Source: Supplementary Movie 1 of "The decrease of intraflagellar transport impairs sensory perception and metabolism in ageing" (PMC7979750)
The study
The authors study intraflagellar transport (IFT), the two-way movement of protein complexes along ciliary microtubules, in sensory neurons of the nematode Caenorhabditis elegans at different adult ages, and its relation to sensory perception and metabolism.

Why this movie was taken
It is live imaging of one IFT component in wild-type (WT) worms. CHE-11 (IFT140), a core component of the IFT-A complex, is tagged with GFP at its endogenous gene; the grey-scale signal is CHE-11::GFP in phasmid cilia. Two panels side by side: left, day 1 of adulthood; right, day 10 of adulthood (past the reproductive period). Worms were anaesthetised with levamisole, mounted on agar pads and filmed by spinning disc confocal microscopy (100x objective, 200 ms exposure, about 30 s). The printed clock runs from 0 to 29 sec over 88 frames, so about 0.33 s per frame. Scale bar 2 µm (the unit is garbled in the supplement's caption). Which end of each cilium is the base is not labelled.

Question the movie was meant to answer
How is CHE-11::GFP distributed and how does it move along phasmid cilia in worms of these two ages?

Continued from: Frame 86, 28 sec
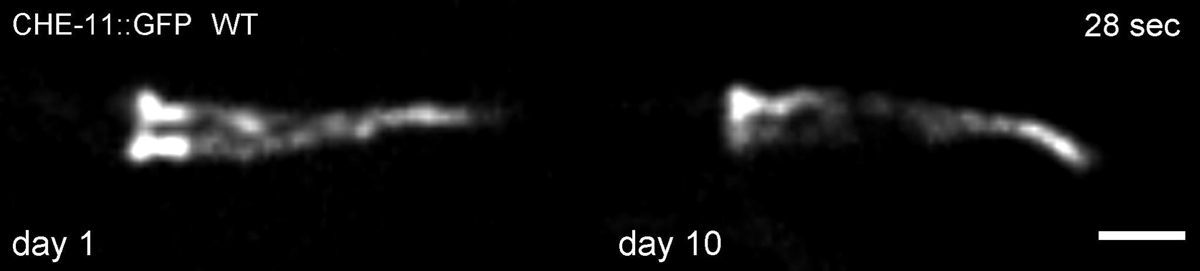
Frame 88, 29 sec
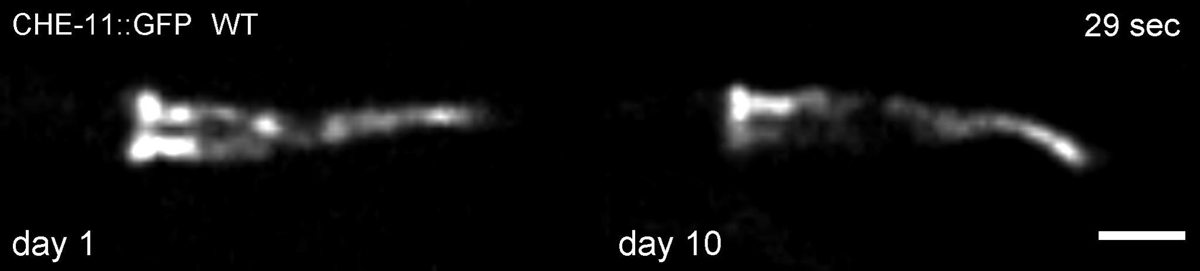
On day 1, motors carry the abreast pair on from both bases, but not in step. One CHE-11 train moves at about 0.6 µm/s and tightens into a compact spot, while its partner on the other shaft spreads and dims. Behind it a fainter patch follows, a spot begins to part from one basal pool and the other stub lengthens slightly, so release continues. Farther out, a patch probably covers about 0.7 µm in 0.7 s, close to the familiar 1 µm/s, leaving a dark gap behind.

At day 10, IFT-A near the base still creeps at roughly 0.3 µm/s, and two middle-stretch patches move outward at about 0.4–0.5 µm/s as the strand's signal shifts tipward. Across the movie, outward transport persists in this older worm but is slower along the whole cilium. Day-1 trains double their speed after leaving the base, whereas these stay near 0.3–0.5 µm/s, so the gap widens farther out. IFT-A also returned in both worms, at about 1 µm/s or more on day 1 and mostly more slowly at day 10, but few return trains stood out. One worm per age cannot establish an age effect.

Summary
Phasmid cilia make no protein, so motors must carry IFT-A out from pools at the presumed bases and bring it back. On day 1, both CHE-11 pools stay bright while trains leave, often in apparent bursts. A cluster waits beside one base at 15 sec and is leaving at about 0.5 µm/s by 16 sec. Another base empties near 25 sec, and both release near 27 sec, so strict alternation does not hold. Trains start at about 0.5–0.7 µm/s, reach about 1 µm/s within some 3 µm and about 1.2 farther out, and blend where the two cilia converge. Leading trains fade near the tips (3, 10 and 16 sec), probably by disassembly. Returning IFT-A runs baseward at about 1 µm/s or somewhat faster (5–6 and 10–13 sec). From other work, kinesin-II and OSM-3 drive the outward traffic and dynein-2 the return.

On day 10, IFT-A still reaches the far end, but patches move outward at only about 0.3–0.5 µm/s from the base to the strand, with little gain in speed. Base material disperses by 25 sec and rebuilds by 28 sec. A bright distal strand persists throughout. Within it IFT-A slips nearly 2 µm baseward between 1 and 9 sec, at about 0.2–0.4 µm/s, and probably again near 19–21 sec.

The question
The movie answers it for these two worms. In both, CHE-11 is concentrated at the base and spread along cilia of similar length, about 8 µm. On day 1 it is strong at both bases and travels as frequent outward trains, mostly near 1 µm/s beyond the base. On day 10 one base is dim, the middle stretch is faint and the distal strand stays bright (compare 0, 8, 15, 22 and 29 sec). Outward movement persists but is slower along the whole cilium, roughly half the day-1 speed near the base and 40% of it in the outer cilium. Return transport is visible in both worms, though few return trains stand out, and it looks slower at day 10. With one worm per age, these frames cannot separate ageing from individual variation, focus or levamisole response.

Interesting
1. On day 1, IFT-A creeps or waits beside a base and then speeds up, often in bursts (10–12, 15–16 and 22–25 sec). Transition-zone crossing may set this pace: in other work single kinesin-II motors there rise only from about 0.1 to 0.35 µm/s before moving faster (PMC11043347). I am confident of the slow start, less so of true bursts or their cause. Imaging CHE-11 with a transition-zone marker and tagged kinesin-II or OSM-3 would test this.

2. Day-1 trains roughly double their speed on the way out, but day-10 trains hardly speed up. OSM-3 might take over poorly or run slowly in the older cilium, or low energy supply could slow all motors. The pattern is clear in these two worms, its cause a guess. Two-colour imaging of kinesin-II and OSM-3 in many worms of both ages would test it.

3. On day 10, the distal strand stays bright beyond a faint middle stretch, while IFT-A drifts slowly both ways within it. Slow trains may crowd there, or turnaround and return may be sluggish. Reported retrograde trains run at about 1.7 µm/s (PMC5331336), far above this drift. Bleaching the strand, or photoconverting it in a photoconvertible CHE-11 strain, would measure exchange and return.

